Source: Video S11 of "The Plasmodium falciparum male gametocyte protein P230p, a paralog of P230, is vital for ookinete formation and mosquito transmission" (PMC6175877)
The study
The authors disrupt the gene for P230p, a protein made only in male gametocytes and gametes, in the human parasite Plasmodium falciparum and study its sexual and mosquito stages. For comparison they also make a mutant of the rodent parasite P. berghei lacking both P230p and its paralog P230.

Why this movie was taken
It belongs to the set S7-S12, cited for the P. berghei comparison. Tail blood from infected mice containing gametocytes was diluted in activation medium; live preparations were examined in a Bürker counting chamber, with counts made about 12-20 min after activation. The view is transmitted light, with no fluorescent marker; the bright straight lines are presumably the chamber grid. Single panel; no clock or scale bar visible. The caption gives only the number, so whether this is wild type or a mutant (probably the double mutant) is unsure.

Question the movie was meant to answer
How do activated male gametocytes of this line behave, and do they interact with the surrounding red blood cells or not?

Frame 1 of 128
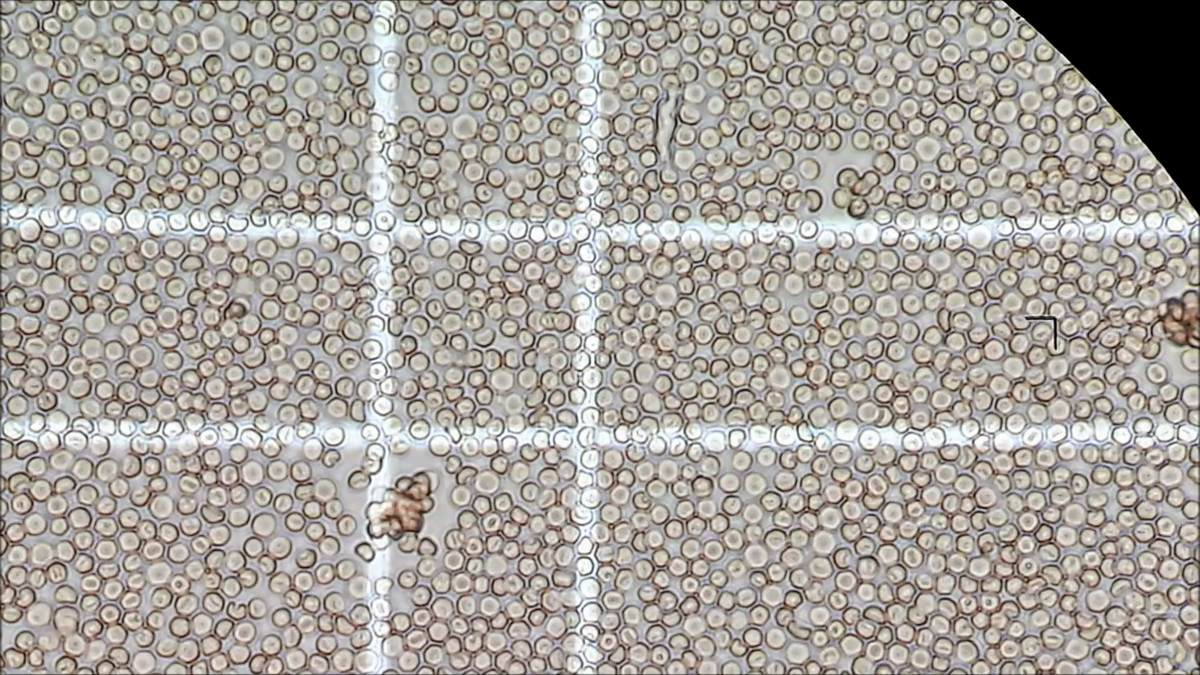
The living parts here are a settled layer of mouse red blood cells and, scattered among them, P. berghei gametocytes that the activation medium has pushed toward becoming gametes. The cooler temperature, higher pH and xanthurenic acid of the mosquito gut normally trigger this step. Over roughly 10-15 minutes, a male is known to replicate its genome three times, assemble axonemes in its cytoplasm, break out of its host cell and release up to eight flagellated gametes. In wild-type parasites these thrashing gametes stick to neighbouring red cells and gather them into clusters called exflagellation centres. P230, on the gamete surface, is needed for that binding in P. falciparum and for gamete recognition in P. berghei, so the question is whether males of this line beat among red cells without capturing them.

At this moment most red cells lie separately in a crowded layer, their outlines still distinct. A few have gathered into compact, overlapping clumps, some bordered by cell-free fluid, as though neighbours had been drawn in. These could be exflagellation centres, but simple red cell agglutination would look the same in a still. No flagellum or individual gametocyte can be identified with confidence, so only motion in later frames can separate active males from passive clumps.

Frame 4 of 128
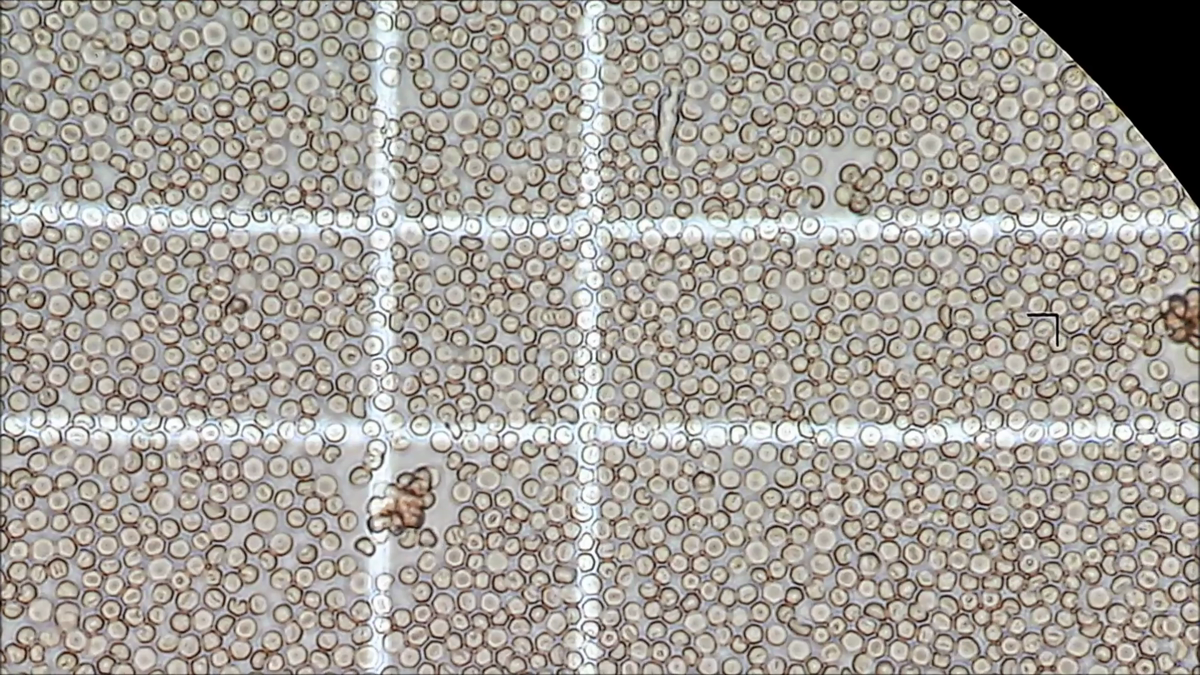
The red cell layer is essentially passive over these few frames: its cells keep their neighbours, and their displacement is shared with the chamber grid, so the view moved rather than the cells. Two places break that rule. In the small rosette of about six overlapping red cells beside a clear patch, the lowest cell and its overlaps change more than any comparable patch of free cells, although none leaves. Internal motion that the free cells do not share fits a male gamete beating among attached cells.

At the large clump by the grid line, most of the body stays as steady as the free layer, and the change is at its lower rim. One red cell just outside the rim swings toward a pale member of the clump, by a fraction of its width, while cells a little farther off stay put. Flow would have carried those too, so something local probably moved it, perhaps a flagellum reaching out of the clump. No flagellum is resolved, and one swing towards the clump is not yet capture.

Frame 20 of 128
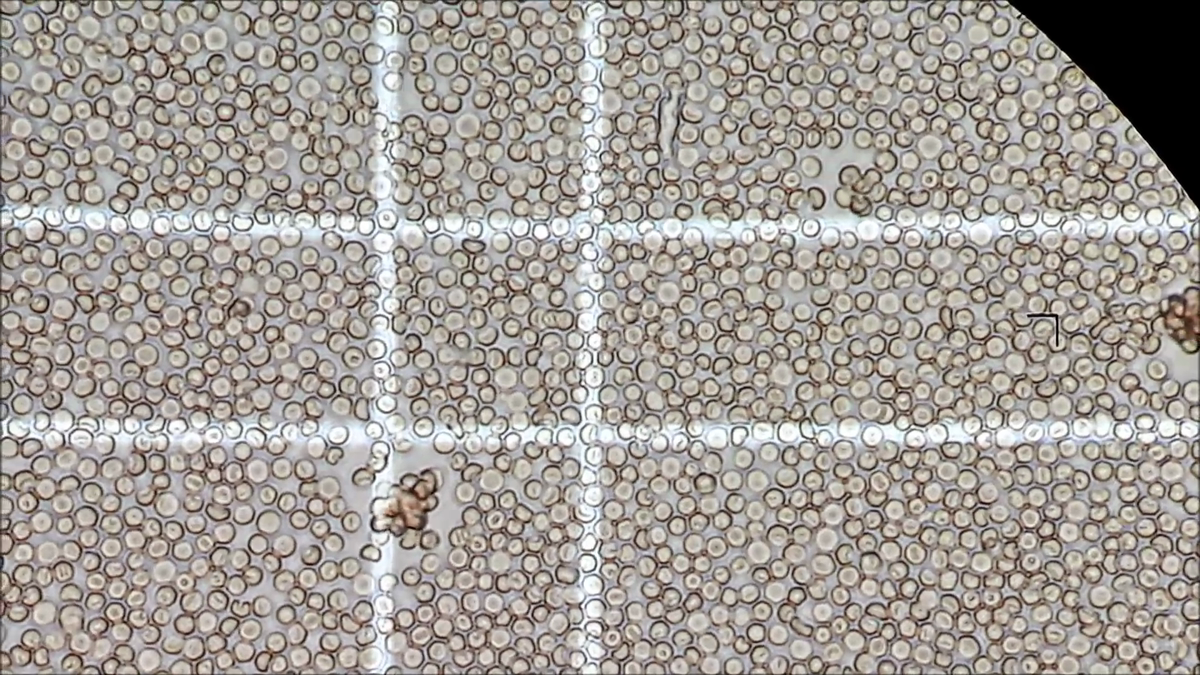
The large clump by the grid line handles a neighbouring red cell during this interval without keeping it. The cell that swung toward the rim tips over, overlaps a pale member of the clump from about frame 5, and then begins to slide outward again by frame 20. The pale member changes shape during the contact, and the clump's own cells shift against the grid more than free cells do. Free cells a little farther off stay where they are, so drift or flow does not explain the contact. A beating male inside the clump, or a flagellum projecting from it, is the likeliest source of the force, although none is resolved and a passive, loosely settling cell could also tip.

The rosette's overlaps also change, most clearly around its lowest cell, while it keeps all its members. Local, repeated movement in two separate groups is easier to explain by males beating among attached red cells than by simple sticking. The contact at the rim was brief, which suggests that touching a clump is not enough for stable capture.

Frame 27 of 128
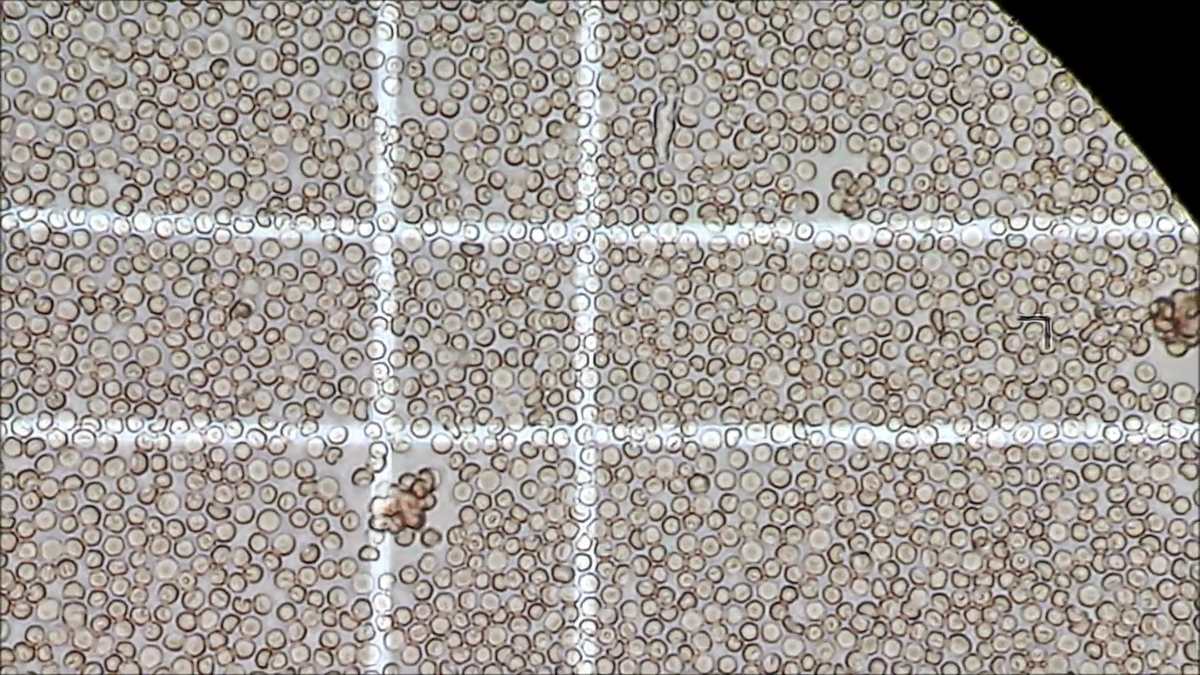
The red cell that had overlapped the rim of the large clump now moves away from it, so a brief contact is ending without capture. Cells a little farther out in the layer keep their places, and the clump itself changes less than most free patches over the same frames. A male inside may be pausing, or its force may reach only the rim.

The rosette of about six cells keeps its members. Its overlaps change in most single steps, though its net change over the whole interval is no larger than that of the layer. Rocking without net travel is what an attached, beating male would produce.

More of a third, denser clump has come into view at the field edge, also beside cell-poor fluid. Such gaps would be expected if gametes had gathered neighbouring cells earlier, though agglutination during settling could leave them too. A lone red cell in that gap remains free, showing no capture there now. No flagellum is resolved.

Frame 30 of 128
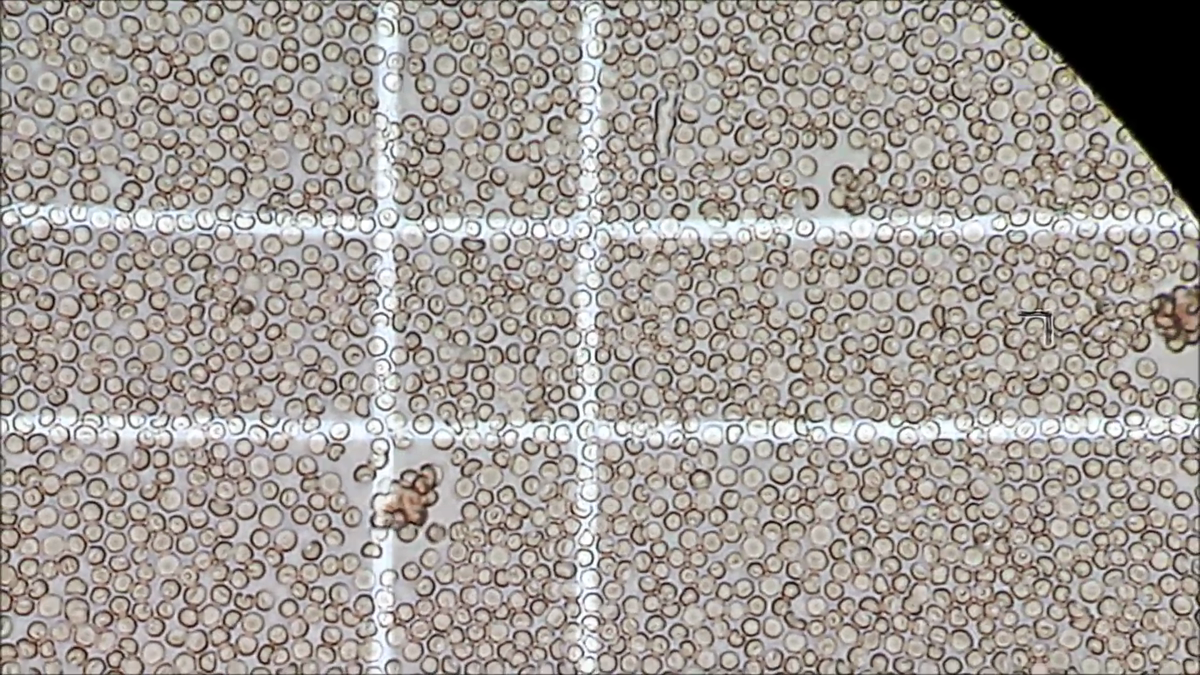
The red cell beside the large clump has now separated from the pale member it had overlapped, and a strip of clear fluid lies between them. No other cell is captured or released over these few frames. The clump's cells on the grid-line side and along its lower rim shift more than free cells do, while the opposite side is steady, so any force inside it acts on only part of the group.

The rosette's cells shift slightly and without a consistent direction, a little more than nearly all free patches. That fits weak rocking by an attached male, but is too brief to prove it.

The lone red cell in the gap beside the edge clump stays free. Next to that clump, a few red cells look elongated and lie roughly in line with it. Tethering to a gamete could stretch them, but cells tipped on edge would look similar, and they are not being drawn inward here.

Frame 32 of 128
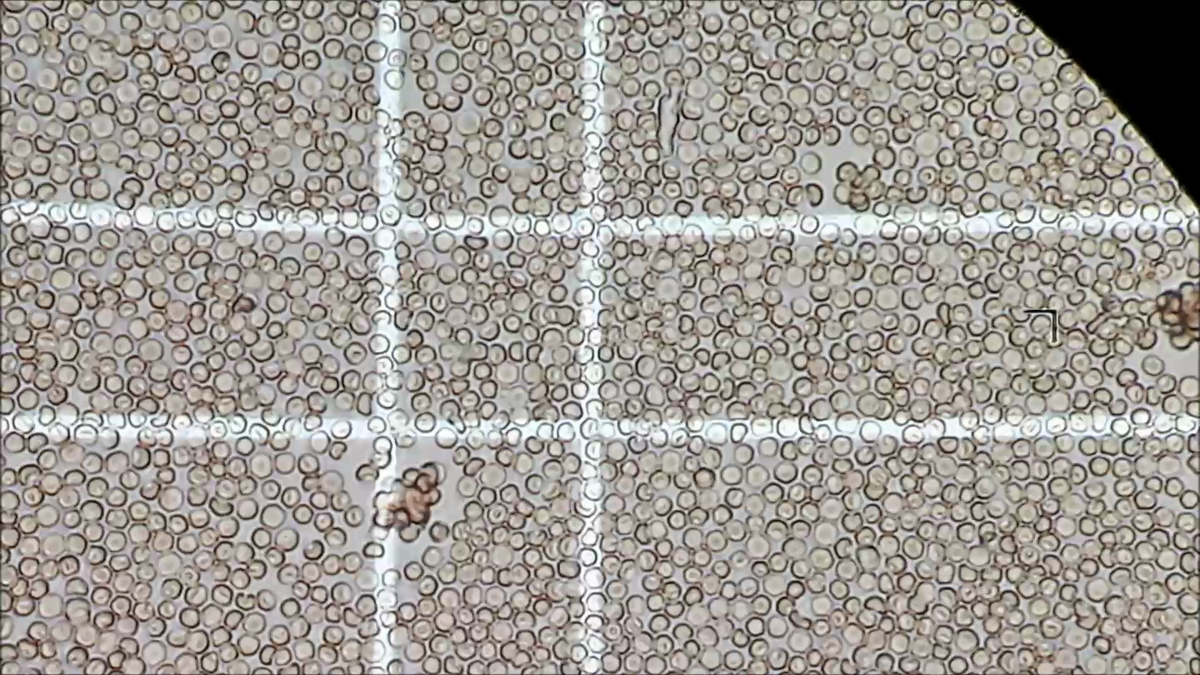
The red cells hold their arrangement over these two frames, and nothing is captured or released. The small rosette, the large clump by the grid line and the edge clump all travel with the grid and the free cells. One rosette cell shifts outward by a fraction of its width, but that is too small to credit to a beating gamete.

The elongated red cells beside the edge clump keep their shape and alignment, and the lone cell in the neighbouring gap stays free. A beating flagellum would be expected to tug tethered cells back and forth, so this steadiness favours cells tipped on edge or passively stuck, although a steady tether or a pause could look the same. A small, darker, granular cell close to them also stays put. It might be a pigmented parasite, but a white blood cell is equally possible at this resolution. So far the clumps show lasting adhesion, not active gathering.

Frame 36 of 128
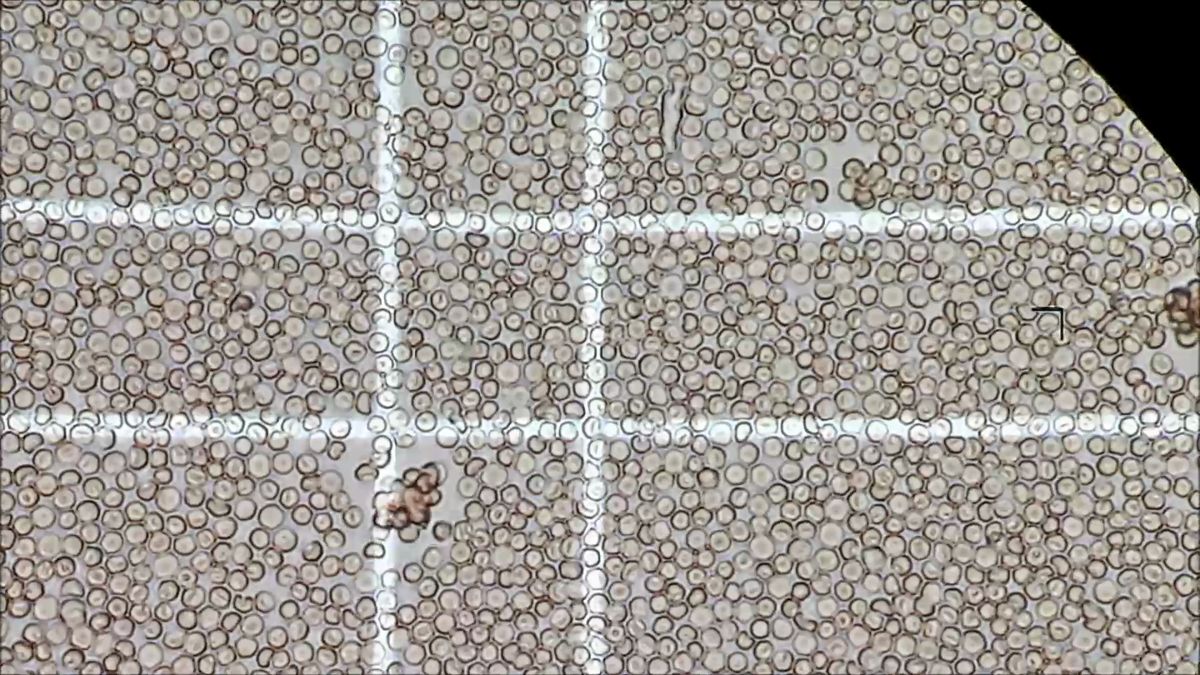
The red cell that separated from the large clump keeps moving away, widening the clear strip between them, while the layer beyond holds its arrangement. Only this cell travels, so the cause is local, either a last push from the clump or passive resettling. The clump itself keeps its members and is as steady as the free cells. The rosette also keeps its members, with slight changes of overlap that exceed those in most of the layer.

The lone red cell keeps its distance from the edge clump, and the elongated cells next to it neither stretch nor recoil. This repeated steadiness strengthens the case that those cells are tipped on edge or passively stuck rather than tugged by a beating gamete.

Near the field edge, some small, darker bodies lie among crowded red cells and stay in place without visibly dragging their neighbours. They might be pigmented parasites, but platelets, cell fragments or overlapping cell rims would look similar. No flagellum is resolved.

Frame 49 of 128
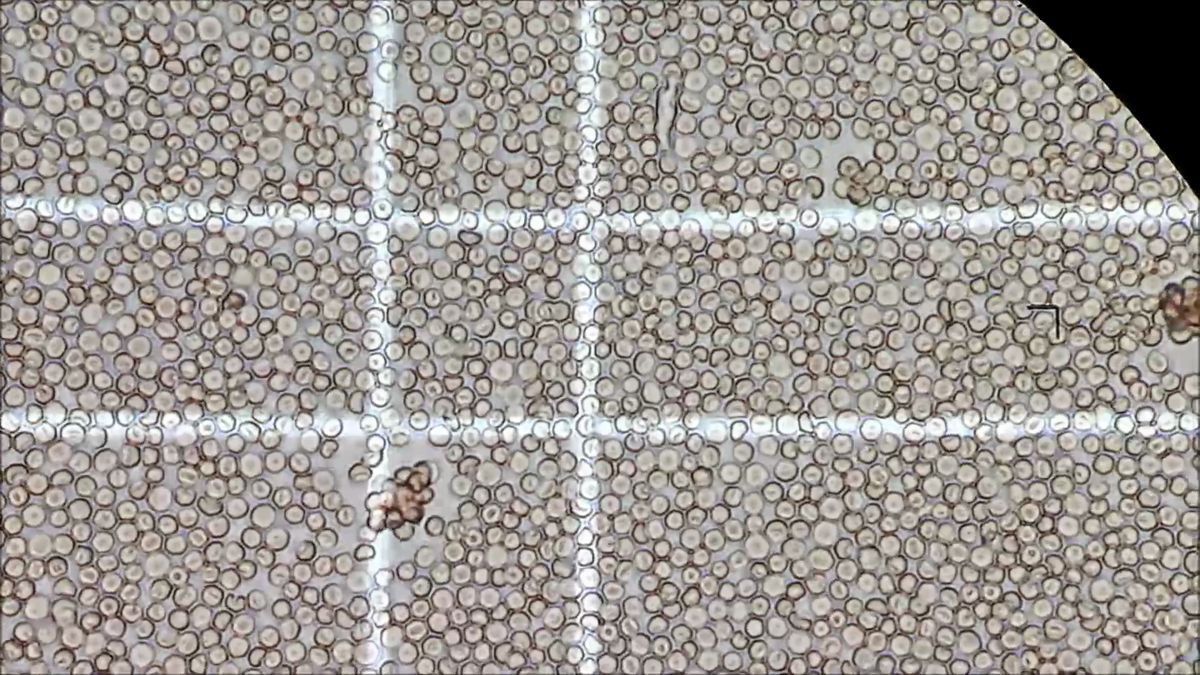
The large clump rearranges on one side. Its cells along the grid line and lower rim take up new overlaps, while those on the far side and the free layer keep theirs. A red cell tucked under that active rim on the grid line also edges outward, away from the clump. Drift or a focus change would affect both sides alike, so a force inside that part of the clump is more likely, probably a beating male, though no flagellum is resolved.

The cell that left the other end of the rim has almost stopped travelling but keeps turning in place, as though still being nudged. The rosette keeps its members and shows only small changes over the interval as a whole.

The elongated cells beside the edge clump keep their alignment, showing no clear back-and-forth pull. No free cell is drawn into any clump, and two neighbours of the large clump have moved away from it rather than in. If gametes gathered these cells, recruitment was probably largely over before this interval.

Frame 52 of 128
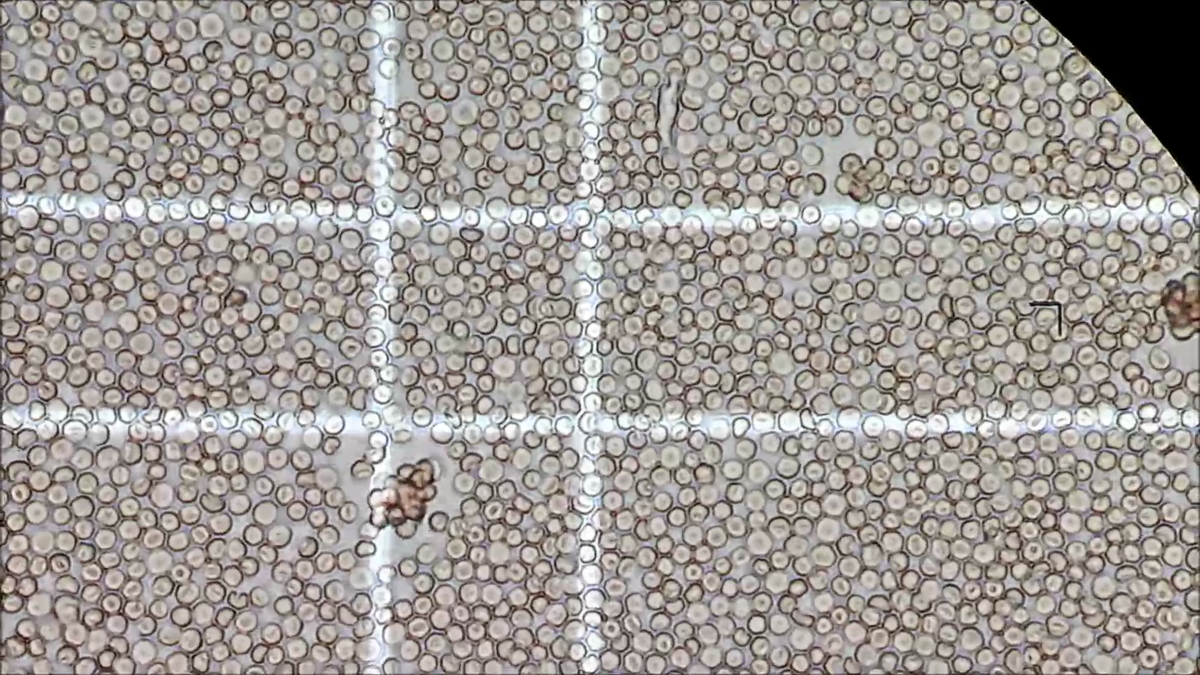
The large clump's cells shift against one another over these few frames, more than any comparable patch of free cells, while its outline and membership hold. The change now includes the side away from the grid line, which was steady before, so the internal force probably moves around or acts in bursts. The red cell that left the rim still turns slightly in the clear fluid nearby. The rosette changes only a little.

The lone cell near the edge clump remains free, and the gaps stay open, so no new cell is recruited. The free layer away from the clumps shows no trembling or parting, and therefore no sign of a male beating there. That absence says nothing about P230: P. berghei males lacking it still gather red cells, with 72-90% of exflagellating mutant males forming centres against 76-92% in wild type (PMC2851734). Held clusters that move from within are thus possible in either genotype.

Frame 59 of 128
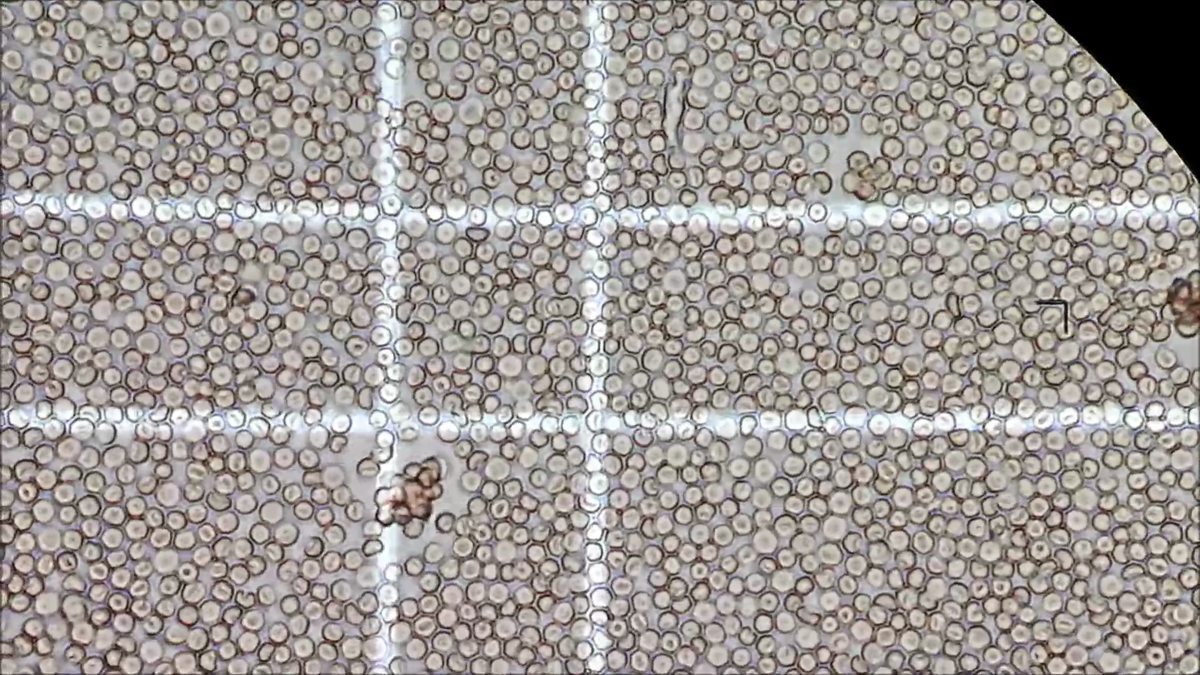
The rosette's red cells move against one another more strongly now. Their overlaps change far more than any patch of free cells, yet none is seen to join or leave, and the single cells around the clear patch keep their positions. The shuffling is visible in single steps, while overlapping free cells elsewhere stay as they are, so a focus shift through stacked cells is a poor explanation. A male gamete beating among attached cells is the likeliest cause, although no flagellum is resolved.

The large clump varies only slightly in outline. The red cell below it on the grid line continues to edge away, and the one that left the opposite end of the rim lies close to the free layer. Both moved outward, so the surroundings of this clump are being loosened rather than gathered in.

The lone cell beside the edge clump stays free, and the rest of the layer shows no local trembling of the kind an unattached, beating male might cause.

